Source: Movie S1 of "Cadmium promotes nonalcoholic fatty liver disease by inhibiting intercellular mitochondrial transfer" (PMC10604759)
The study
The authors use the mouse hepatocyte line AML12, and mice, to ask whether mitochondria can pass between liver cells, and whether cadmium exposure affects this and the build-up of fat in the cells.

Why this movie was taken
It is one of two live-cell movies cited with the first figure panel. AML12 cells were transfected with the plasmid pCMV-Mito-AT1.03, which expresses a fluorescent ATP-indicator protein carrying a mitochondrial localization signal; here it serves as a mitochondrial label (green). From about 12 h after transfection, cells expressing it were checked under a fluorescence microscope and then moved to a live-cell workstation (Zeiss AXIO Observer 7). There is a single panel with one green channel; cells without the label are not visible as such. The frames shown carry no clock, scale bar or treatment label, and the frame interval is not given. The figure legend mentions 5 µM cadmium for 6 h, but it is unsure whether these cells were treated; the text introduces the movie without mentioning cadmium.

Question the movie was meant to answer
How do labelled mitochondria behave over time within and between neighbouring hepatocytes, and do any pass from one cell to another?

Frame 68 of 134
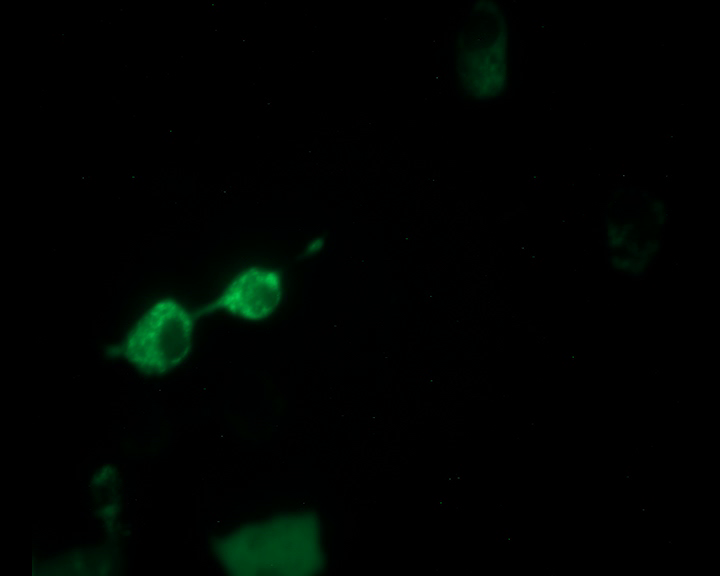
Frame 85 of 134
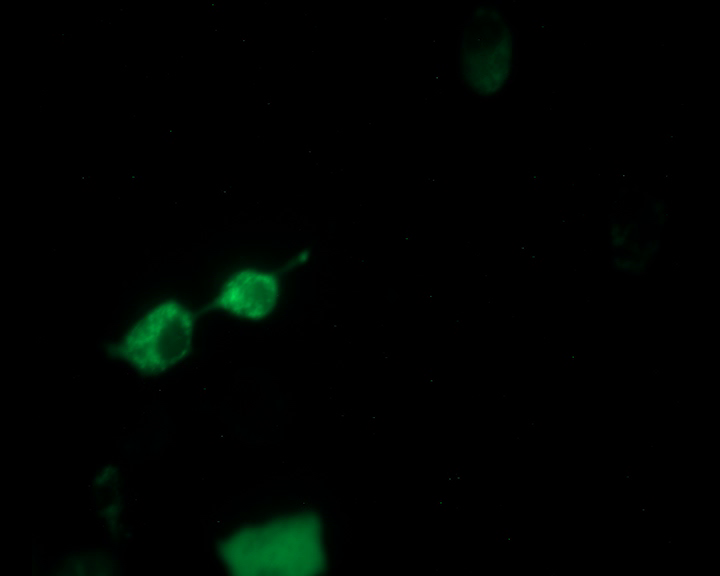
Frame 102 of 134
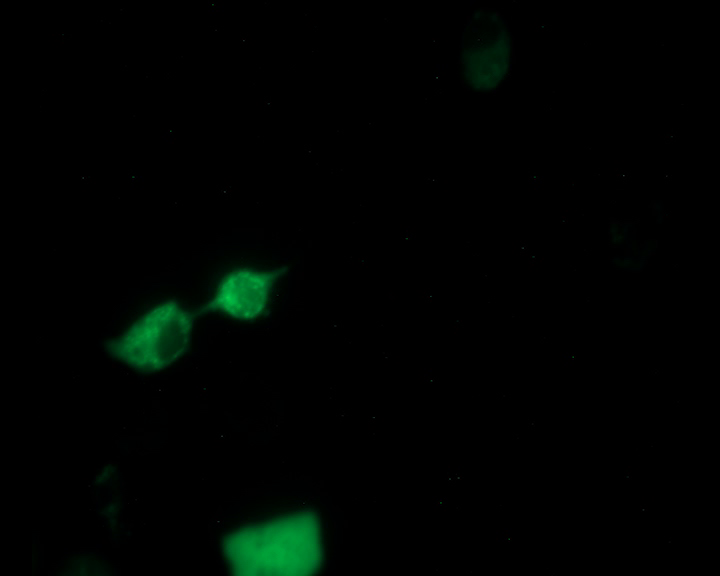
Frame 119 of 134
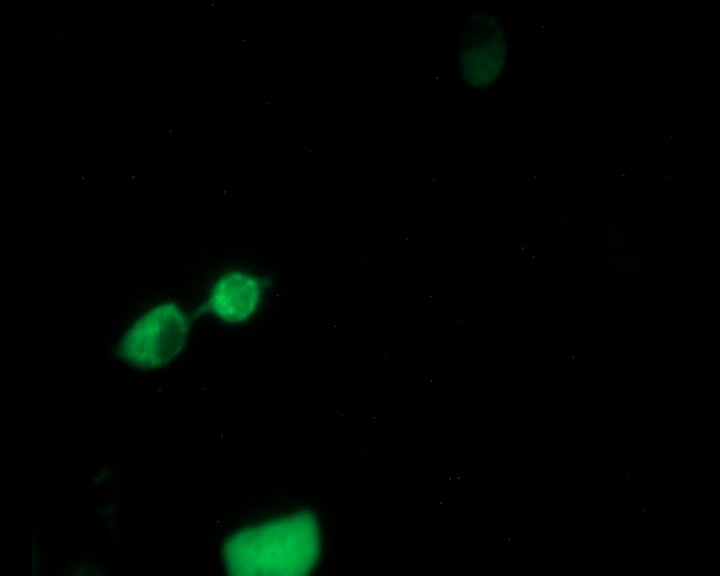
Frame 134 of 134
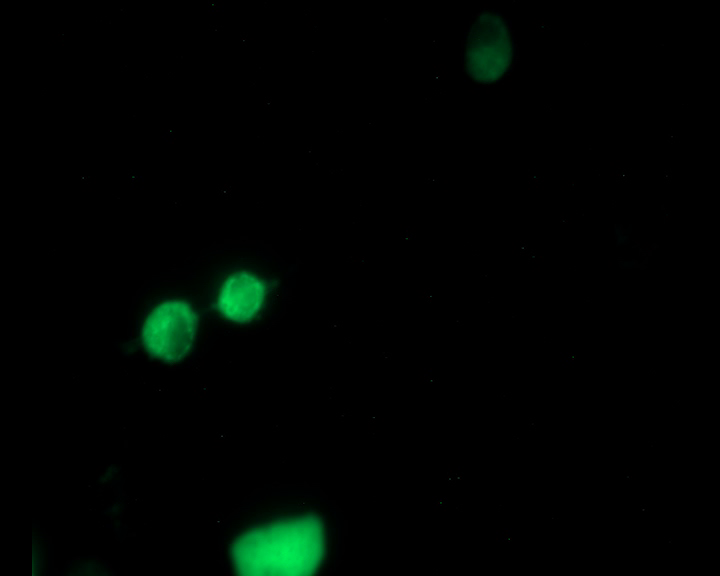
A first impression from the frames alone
A labelled rod leaves the second cell, travels along the link and merges with the first cell's corner. Seen: the link is thin and faint by frames 111-115. Label then extends from the second cell (118-119), stands as a separate short rod in the link (122), and lies at the first cell's facing corner by about 126-128. The link is nearly empty behind it. Background knowledge: membrane bridges in other cells can carry mitochondria. Inference: this could be one mitochondrion or a cluster crossing an open bridge. It could also be a bolus of reporter-filled cytoplasm squeezed through by contraction, or a membrane swelling that never enters the first cell. Both partners carry the same label, so entry is not shown. It is the only cargo-like body seen to cover the whole link, so it bears most directly on the movie's question.

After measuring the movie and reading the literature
Labelled body crosses a bridge between liver cells
Once in this movie, a mitochondria-like glowing body leaves one liver cell, travels along a thin bridge and reaches the edge of its neighbour; the paper's first figure already shows this moment as mitochondrial transfer, but entry into the neighbour cannot be tested here.

What cannot be shown comes first. Both cells carry the same single-colour label, so this movie cannot test whether anything enters the second partner, whether the bridge is open, or whether the body is a mitochondrion rather than labelled cytoplasm. The event was seen once, on one bridge.

Two bright hepatocytes touch at the start, draw apart and leave a bridge that thins over about 100 frames. By frames 112-117 it is nearly empty. The first reader saw a rod leave cell 2, cross and merge with cell 1's corner. That observation holds.

I measured brightness along the bridge relative to the cells, so jitter does not count as motion. From frame 118 the near half fills. In frames 121-126 a peak moves from 32.5 to 47 px from cell 2's centre, about 2.8 px per frame, at raw height 64-68, while closing on cell 1. It is therefore not a stationary swelling overrun by a moving cell. The same detector on all 75 frames from 60 to 134 finds mid-link peaks in 8: these six consecutive frames, and two others of negligible prominence. A second, leading peak appears in three frames, so two bodies or one beaded rod is possible but tentative. The link's signal roughly doubles, holds, then returns to baseline by 129-130, leaving a shoulder on cell 1's corner. Focus is stable and no frames are repeated.

Several measurements weaken the interpretation. The link brightens ahead of the body, and both cells are rounding up, so cytoplasm may have been pushed along. Cell 1's brightness rises before, during and after arrival, so it gives no support for entry. Partial excursions from cell 2 near frames 85-95 and at 105 do not cross. A leftover division bridge is not excluded.

Movie S2 cannot serve as repeat or control: its pair has no long thin link and the detector fails on it.

The paper already uses this event. Its text says live imaging showed cross-cell transfer, and Fig. 1A enlarges this pair. A bright object at the field edge places its third and fourth panels inside the event. The paper gives no tracking, direction or time unit. Cargo or mitochondria moving through bridges is known from stromal cell-hepatocyte tubes and glioma nanotubes, and bladder cells show transfer with two dyes.

So the movement is real and is the best support in this movie for the paper's claim. It is not new, and it shows movement along a bridge rather than completed transfer.

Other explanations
1. Bolus of reporter-filled cytoplasm, or a membrane pearl, squeezed from rounding cell 2 (about 0.25). For: diffuse brightening ahead, and the cell centroids approach by about 0.9 px per frame. Against: a narrow peak holding its raw height over 6 frames. Mixed mitochondria plus flow belongs to the best explanation.

2. The body stops at the junction or outside cell 1 (closed bridge); not excluded. For: it merges optically at the corner and cannot be followed inside. Cell 1's total signal rises before, during and after arrival, so that rise is no evidence for entry.

3. Cell 1 advances over a stationary swelling (under 0.05). Against: the peak also moves 14.5 px from cell 2 in 5 frames.

4. Focus, display or splice artefact (under 0.03). Against: stable sharpness, no identical frames.

5. Late division bridge between sisters rather than a nanotube: not excluded; the pair touches at frame 1 and earlier history is not recorded.

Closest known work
Nearest: PMC10604759 (source, opened), the same event, claimed and illustrated in Fig. 1A. Left as new: only the tracking (direction, steady motion, peak control), which is a measurement and not a new finding.

PMC7554948 (opened at matching passages): mesenchymal stromal cells and hepatocytes joined by tubes left as cells move apart; cargo moves both ways at 627 and 1,656 nm/min; mitochondrial transfer confirmed by a species-specific antibody. Same: hepatocyte partner, tube from separation, moving cargo. Different: two cell types, and a label that shows entry.

PMC10598779 (opened at matching passages): mitochondria filmed running in F-actin-positive nanotubes of U87 glioma cells at 5-10 min intervals.

PMC5362504 (opened at matching passages): mitochondria pass from T24 to RT4 bladder cells, shown with two dyes.

PMC11426248 (abstract only): nanotube mitochondrial transfer in pigment epithelium with two labels.

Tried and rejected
Edge-to-edge kymograph: the moving edge swallowed the body; replaced by centroid reference. Column-wise peak detector: contaminated by cell edges before frame 85; replaced by the control in a check. Cell 1 total intensity as a test of entry: rises steadily throughout. Movie S2 as a negative control: dropped, different geometry and the detector fails; its readings also repeat in pairs over frames 101-130, suggesting duplicated frames there. Speed in micrometres: not calculated, no scale or frame interval.

